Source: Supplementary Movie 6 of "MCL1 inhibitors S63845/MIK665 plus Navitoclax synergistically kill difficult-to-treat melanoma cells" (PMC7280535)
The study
The authors test BH3 mimetics, small molecules that block pro-survival BCL2 family proteins, on human melanoma cell lines, many of them derived from patients. They use inhibitors of MCL1 and of BCLXL, alone and in pairs, in culture and in mouse xenografts.

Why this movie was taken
It is part of the live imaging of lines resistant to or relapsed from current therapies. The cells are MB4667, a line from a patient who had relapsed after immunotherapy or targeted therapy, treated with S63845 (MCL1 inhibitor) plus ABT-263 (navitoclax, BCL2/BCLXL/BCLW inhibitor); the methods give 0.625 µM for these assays. Companion movies show the same line with DMSO and with another drug pair. Single panel from an IncuCyte S3: phase contrast (grey) overlaid with green fluorescence from a Caspase 3/7 Green reagent added with the drugs, which reports active caspase 3/7. Images every 4 h for 48 h; the clock is printed at lower right. Field 1.41 x 1.08 mm; scale bar 400 µm.

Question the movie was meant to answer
Do the cells' shape, coverage of the dish and caspase 3/7 signal change during treatment with this drug pair, and if so when and in which cells?

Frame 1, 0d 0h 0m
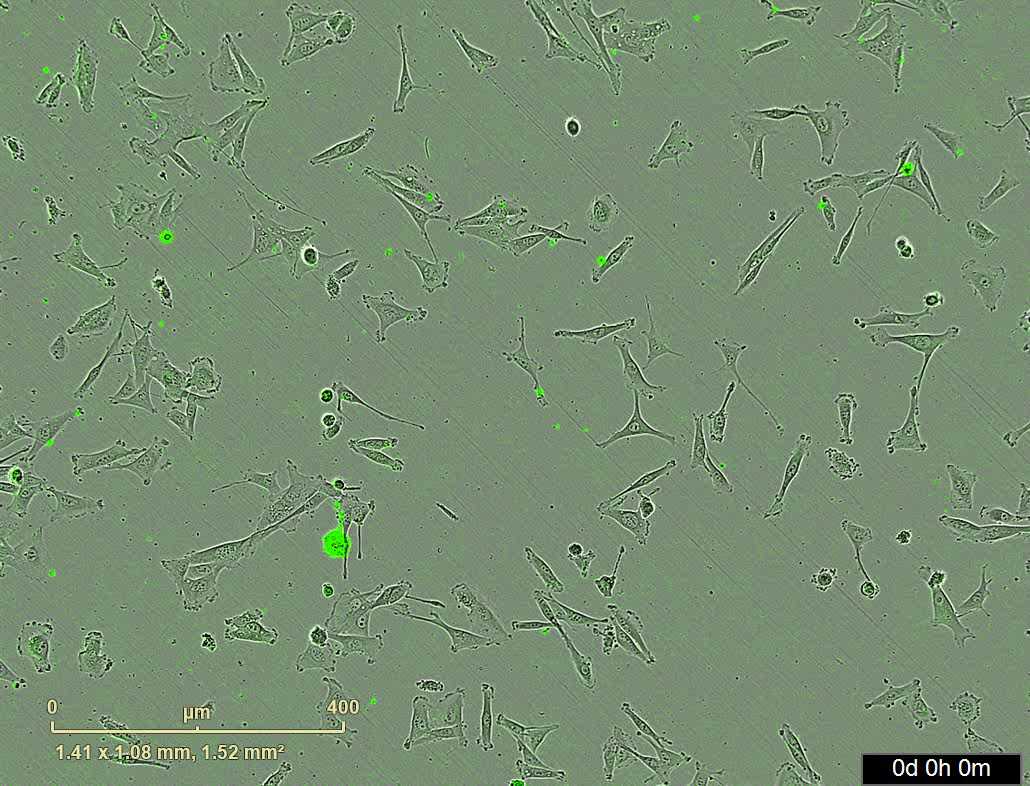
These patient-derived MB4667 melanoma cells stay alive partly through a balance on their mitochondria. From other work, MCL1, BCLXL and their relatives hold BAX and BAK in check and sequester BH3-only proteins such as BIM. If that restraint fails, BAX and BAK permeabilise the outer membrane, cytochrome c escapes, and caspase 9 activates caspases 3 and 7. S63845 blocks MCL1 while ABT-263 blocks BCLXL, BCL2 and BCLW, so neither arm can easily cover for the other. The experiment asks whether a line that relapsed from therapy still depends on these guards. Reagents of this kind typically release a DNA-binding dye when caspase 3/7 cleaves them, so a dying cell should light up at its nucleus.

At the start, most cells are adherent and intact: spindle-shaped, triangular or polygonal, with long processes, visible nuclei and extensive bare substrate between small groups. Their adhesions and cytoskeleton are evidently holding. A minority are rounded or have knobbly edges; these could be dying, dividing or incompletely spread. Caspase signal marks a few small round cells, probably background death, while most spread cells lack it. The largest bright patch lies beside a cell group without a clear cell outline, so it is probably debris or a dead remnant and not a drug response.

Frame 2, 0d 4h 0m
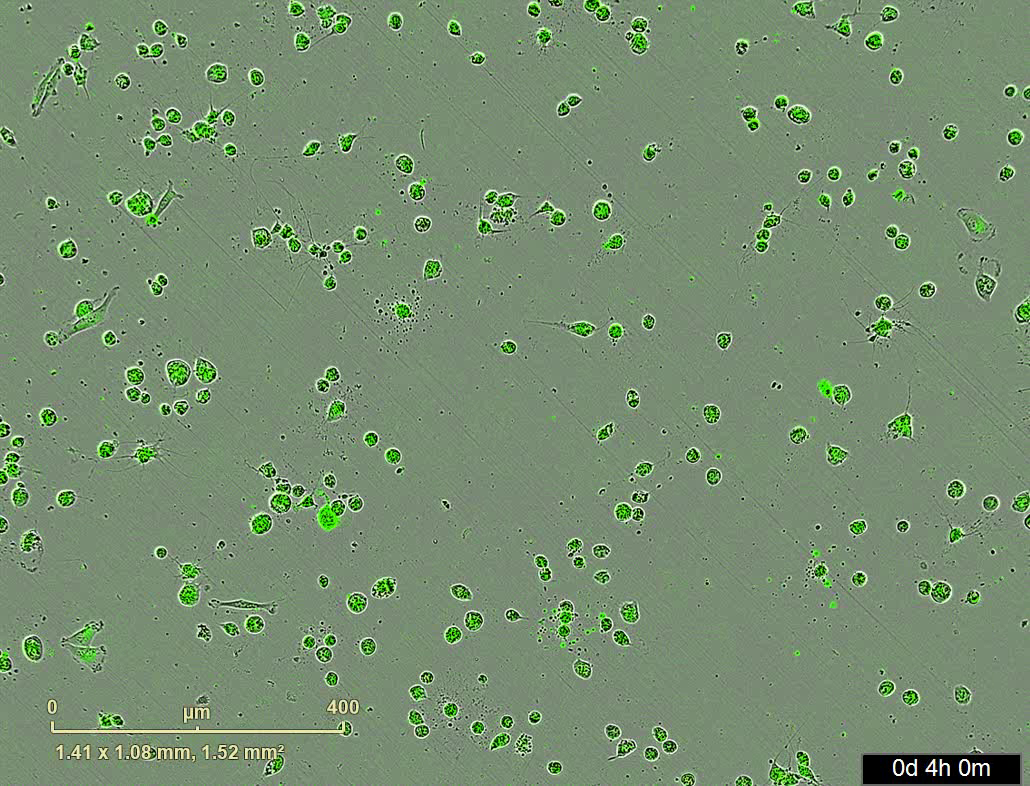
Most of the population has collapsed within one four-hour interval, in the way apoptotic cells do. Nearly all the spread cells have become small, rounded, reporter-positive bodies, often still clustered where their groups stood. Such speed suggests that these cells were already primed: with both guards blocked, BAX and BAK could probably permeabilise mitochondria without new gene expression. In other cells, caspases cut adhesion and cytoskeletal proteins, and cut ROCK1 drives forceful actomyosin contraction and blebbing (PMC8087448). That fits the fine retraction fibres left around several bodies and the fragments, probably blebs or apoptotic bodies, scattered around others.

The reporter alone is weaker evidence here than it looks. In the companion DMSO movie, spread, healthy cells also take on a diffuse signal by 4 h, and the signal summed over the field is about as large, perhaps from dye uptake or background. Apoptosis is therefore read from collapse, fragments and signal together, and mitotic rounding would not explain so many fragmenting bodies. The interval hides whether caspase activation preceded rounding.

A few cells remain spread with diffuse signal no brighter than some untreated cells, so they are responding later or are less dependent on these guards. The signal fills much of each shrunken body, so its nuclear location cannot be resolved here.

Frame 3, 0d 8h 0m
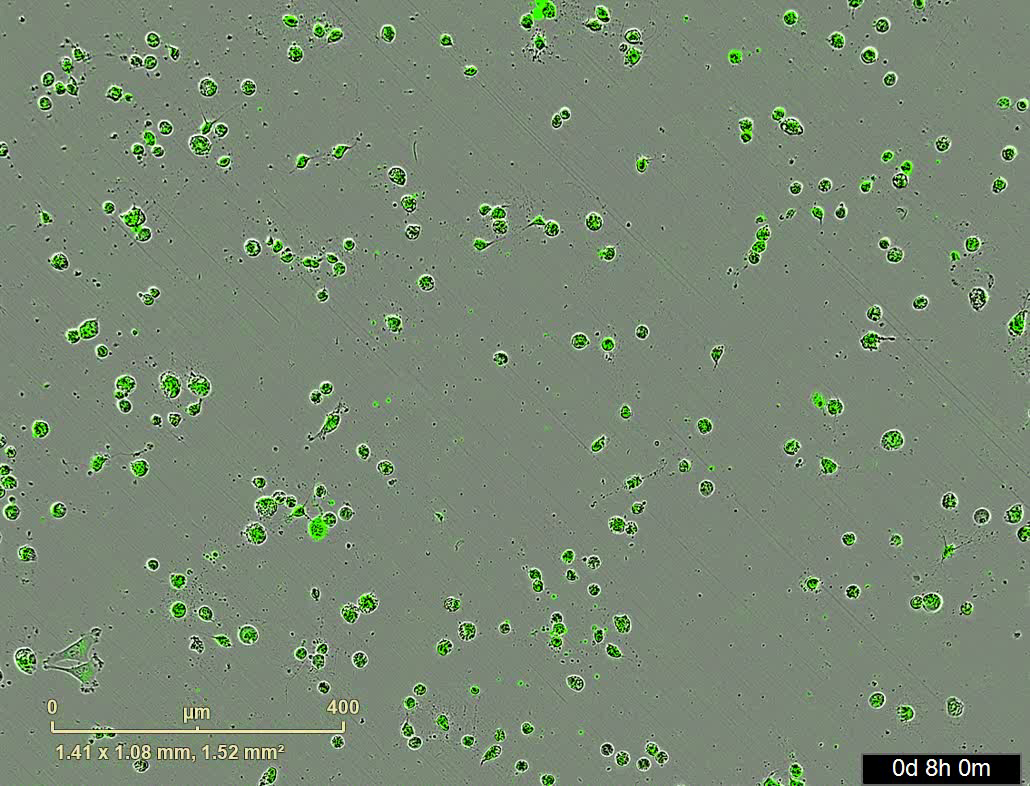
The late responders are now following the rest: most cells still spread at 4 h, including those beside the rounded groups and the flat ones at the far side of the field, have rounded up, generally with reporter signal. Their delay therefore mostly reflects slower commitment, not resistance, probably from cell-to-cell differences in BIM, BAX/BAK or residual guard proteins. One adjoining pair is still spread and has even drawn out its shared-side processes by about 14 µm, so its cytoskeleton works. Its diffuse signal has dimmed since 4 h and lies within the range of untreated cells in the DMSO movie, so nothing yet shows that these two cells have activated caspase 3/7.

In cells that collapsed earlier, apoptosis has moved into demolition. Several larger bodies have gone from smooth-edged to knobbly and coarsely granular, and many long retraction fibres have disappeared or broken into beads, consistent with continued blebbing and cytoskeletal breakdown. No neighbouring cells visibly clear these remains, and most bodies stay where they rounded. Signal persists but is patchy, which could reflect condensed, fragmenting nuclei, though this resolution cannot show that.

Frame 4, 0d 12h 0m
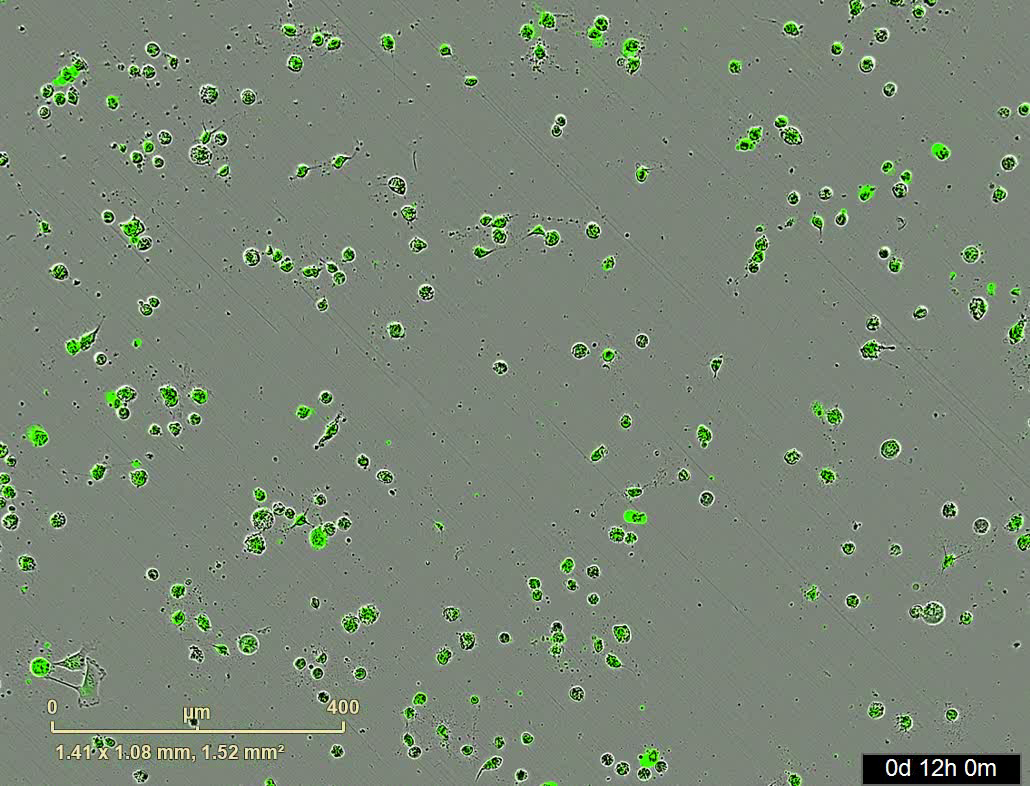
Most cells have passed the commitment stage, and their corpses are now changing at different rates. Some rounded bodies have lost their sharp edge and are surrounded by a diffuse reporter haze, including one near the left edge that was compact at 8 h. This probably marks secondary necrosis: with no visible clearance by neighbours, the plasma membrane eventually fails and stained contents leak out, although a body lifting out of focus could look similar. One large body on the far side is failing differently: it has begun to balloon, from about 27 to 32 µm across, paling inside a smooth outline, as a cell taking up water would. Other corpses have shrunk or become more ragged, and a few have dimmed, which may reflect dye loss or DNA breakdown and does not imply recovery.

The last clear spread pair is still reshaping. One cell has become narrower; the other has turned and moved its body away from its old contact point, whose tip stays put and is now joined to it by a long, thin tail. The neighbouring corpse, smaller, smoother and brighter, has shifted about 20 µm up to those tips. The pair's diffuse signal keeps fading, as it does in untreated cells, so full caspase activation has probably not happened in either for 12 h. Whether they are resistant or merely slower remains open.

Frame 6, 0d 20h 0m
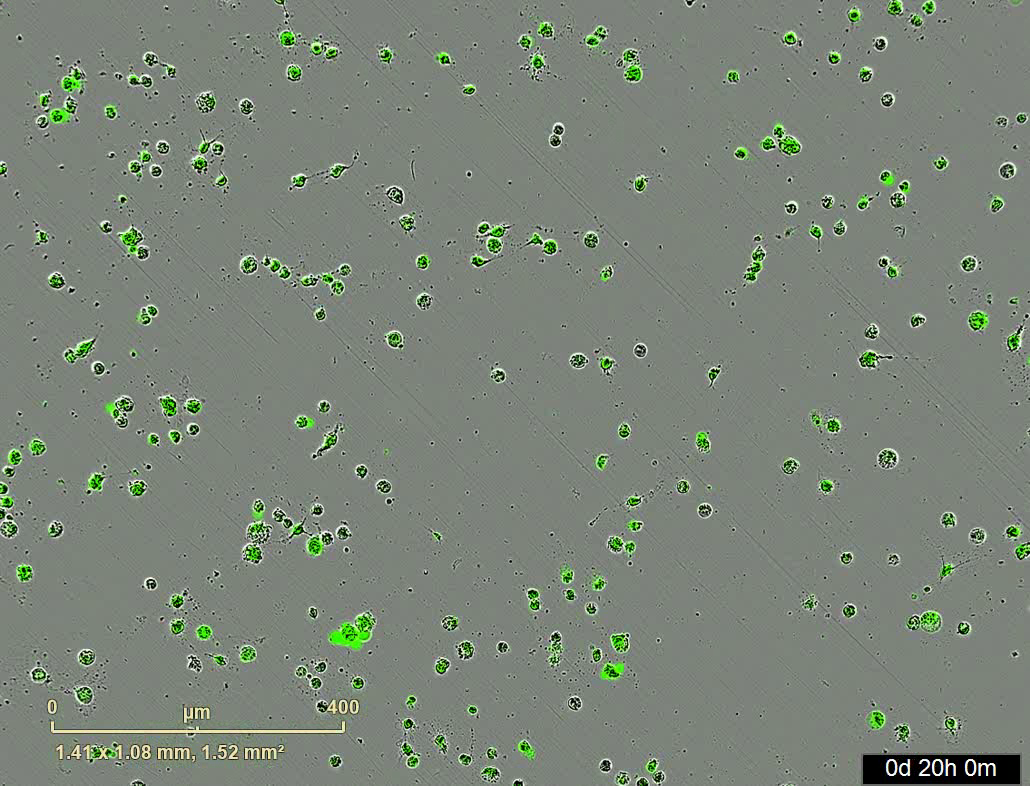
The last clear holdouts have now died: the spread pair lost its adhesions one cell after the other, so they were slower, not resistant. By 16 h one cell had rounded while its partner was drawing in its edges and leaving thin trailing fibres; by 20 h both are compact, granular bodies amid fragments. The last to collapse carries more reporter signal than nearly all untreated cells in the DMSO movie, so apoptosis is likely. The first is no brighter than the brighter untreated cells, so its death is read from its shape and fragments, and rounding may have preceded peak reporter signal. Perhaps both had less BIM or more residual guard protein, and took longer to reach the BAX/BAK threshold.

Among the corpses, bright reporter haze comes and goes asynchronously: several that flared at 12 or 16 h have dimmed, while others flare now. Brief membrane failure, with stained contents released and dispersed, would fit. The large ballooning body reached about 36 µm at 16 h and has since shrunk to about 32 µm, as if its swollen membrane had given way. However, the body near the left edge is again compact and sharp, so the earlier secondary necrosis reading is less certain there; loose, out-of-focus stained material is an alternative. Elongated remnants barely move, and no cell visibly respreads.

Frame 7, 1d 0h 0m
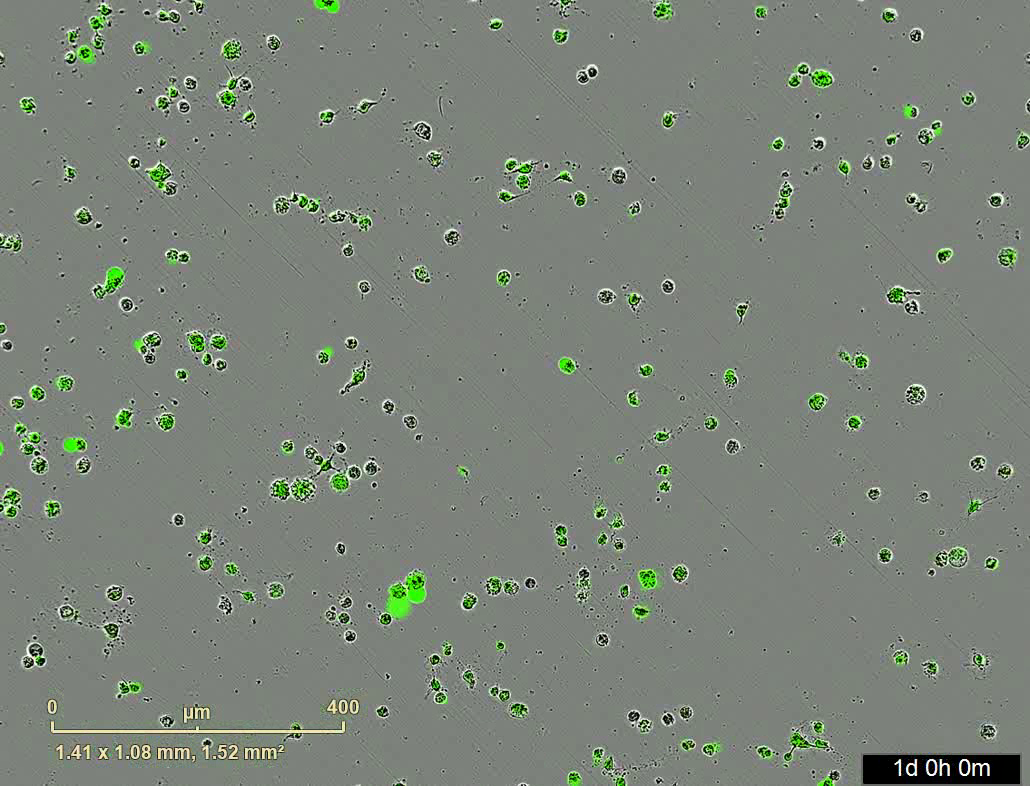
The population is now past cell death and into corpse decay, with no cell respreading or resuming growth. The whole field has shifted in register by nearly 100 µm, and the companion movies of this line shift almost identically over this interval, so the plate or stage moved. Corpses appearing or vanishing along the field's edges, including the branched, reporter-positive ones newly in view at the bottom, are therefore neither growth nor loss.

Against that common shift, most remnants hold position, including elongated ones that kept their shape, but a few have moved. One large knobbly corpse has rolled from one side of its neighbour to another, and the brightest cluster has shifted as a unit, so these are probably only loosely tethered and may have been jolted with the plate.

Leakage continues asynchronously. One elongated corpse has gained a rounded, reporter-filled bulge, while the brightest cluster's irregular haze has become two smooth lobes beside granular bodies. These lobes lack a sharp phase edge, so they could be thin, watery membrane blisters or gel-like DNA escaping through a rupture; either would support secondary necrosis. Haze beside other corpses has faded, suggesting dispersal, although defocus could contribute.

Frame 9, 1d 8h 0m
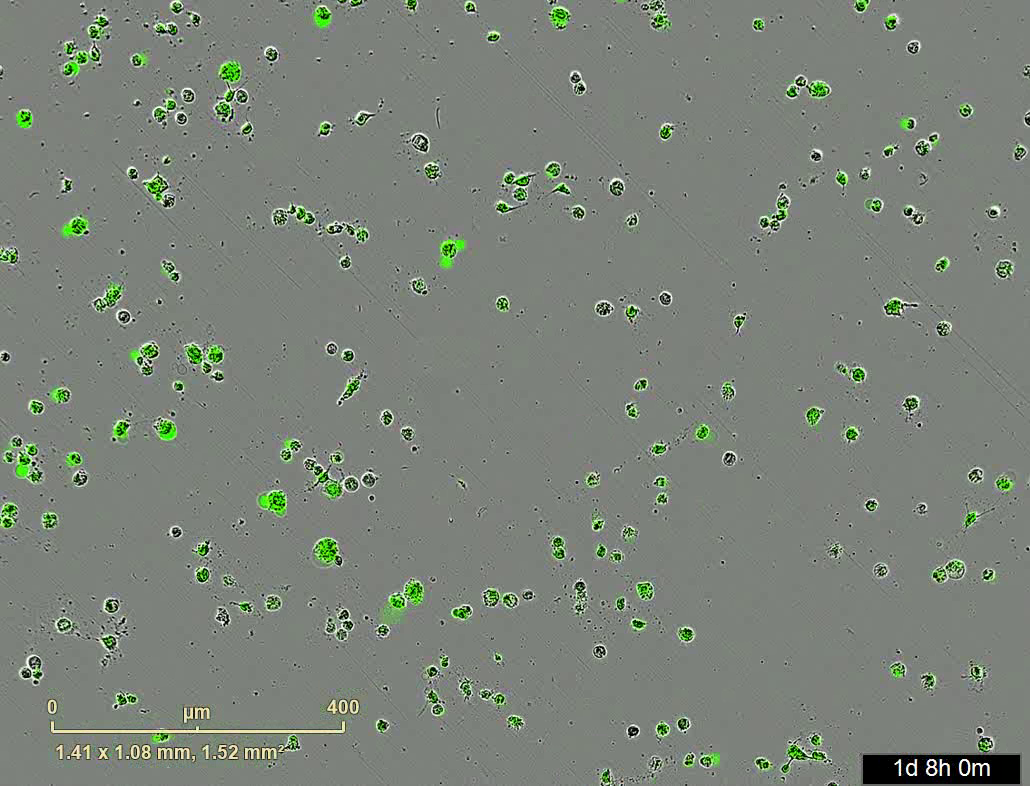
The corpses are still losing membrane integrity one by one, and this interval shows it clearly in two large knobbly bodies that lay side by side at 24 h. By 28 h one has lifted a thin, smooth rim off one side of its granular, reporter-filled core, leaving a clear crescent still visible at 32 h; its partner has sprouted rounded, reporter-positive bulges by then. Another corpse bulges along one side from 28 h. The core itself hardly enlarges, so the rim suggests plasma membrane lifting as water enters, strengthening the case for secondary necrosis. In other cells, gasdermin E cut by caspase 3 can permeabilise the membrane (PMC8720079) and NINJ1, which swelling activates, can rupture it (PMC10657445), but neither is tested here.

Some leaked or blistered material is lost quickly: the bulge on the elongated corpse is largely gone by 28 h, and the brightest cluster's smooth lobes fade to about a quarter of their signal, leaving diffuse haze through 32 h. They probably burst or dispersed, while haze appears around other bodies. The rimmed ball has also drifted roughly 75 µm to rest against a small corpse, passively rather than by crawling. No survivors spread or regrow.

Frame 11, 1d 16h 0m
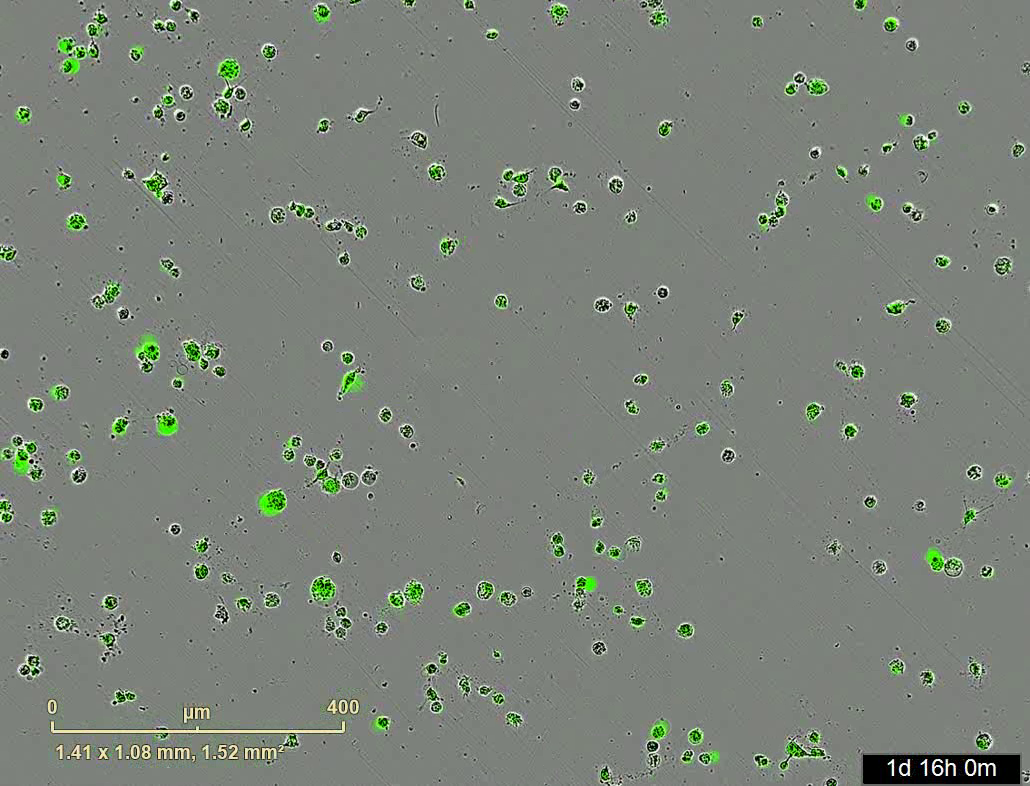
The dead population keeps leaking piecemeal, and individual corpses hold their released or blistered material for very different times. One elongated corpse had no lobe at 32 h, bore a large reporter-positive one at 36 h and a fainter one by 40 h, while a corpse whose lobes were obvious at 32 h was compact within four hours. By contrast, the partner of the rimmed ball merged its separate bulges into one broad lobe that has lasted, and the corpse bulging along one side still does. Perhaps membranes reseal to different degrees, or trapped DNA disperses at different rates.

Another route to lysis is visible beside the central group: a small corpse has been swelling slowly, from about 19 µm at 24 h to about 26 µm, with a smooth outline, a pale interior and almost no reporter. It probably is becoming an osmotically swollen ghost whose membrane has not yet burst.

The rimmed ball slid about 55 µm further by 36 h, leaving the small corpse behind, then stopped near another group; its clear crescent is fainter but still traceable, so the lifted membrane has probably partly collapsed. Such drift suggests lost adhesion. New haze by other corpses shows that late membrane failure continues. No cell respreads or divides.

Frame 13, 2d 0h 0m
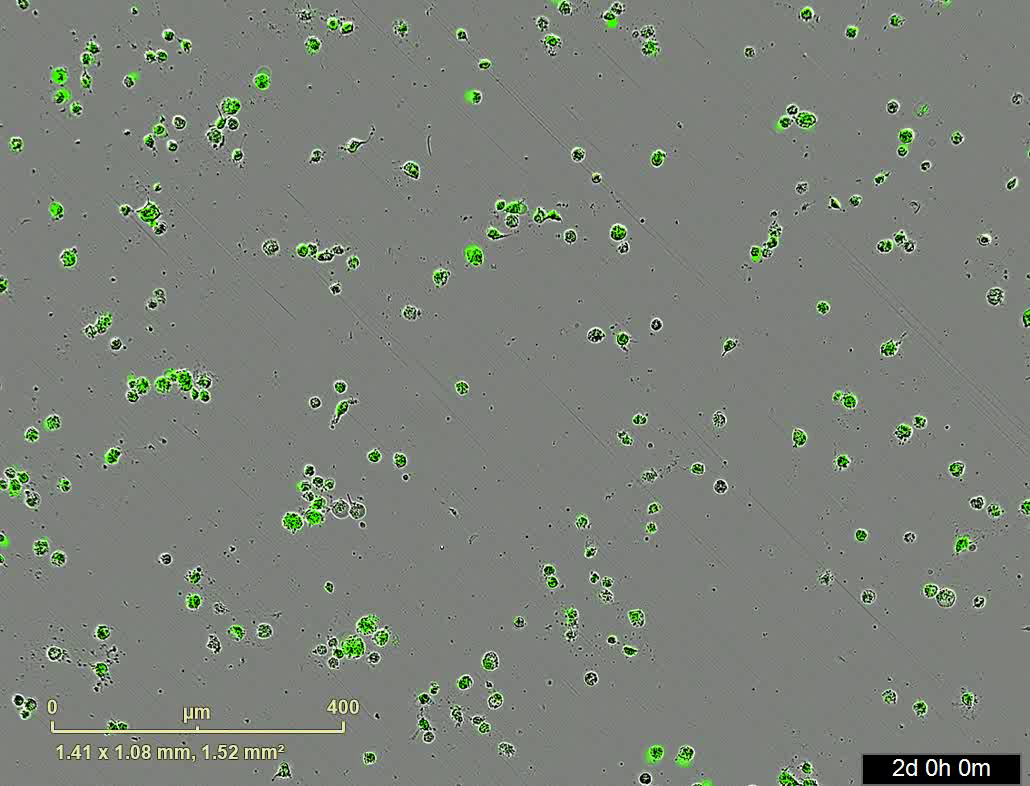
The culture ends as a field of corpses that still leak and now, having lost adhesion, also collect together; no cell respreads or divides through 48 h. Many lobes collapse by 44 h, including the one on the elongated corpse, while the rimmed ball's partner loses most of its broad lobe and is compact by 48 h. Some longer-lasting lobes were therefore temporary too. Membrane failure continues: one small corpse near the top now has reporter-positive material inside a thin rim, consistent with late membrane lifting, and the slowly swelling corpse and its neighbour are now pale, smooth ghosts with little reporter left.

Between 44 and 48 h the whole field shifts, as it does almost equally in the companion movies, and several corpses relocate in different directions. The partner moves about 35 µm onto the neighbouring group, the ball slides about 60 µm so that it and a nearby pair come together, and the corpse with the side bulge has probably moved into a group about 90 µm away. Plate handling probably rolled them, with DNA released from ruptured cells perhaps helping them stick. Clustering here is passive and does not indicate renewed migration or growth.

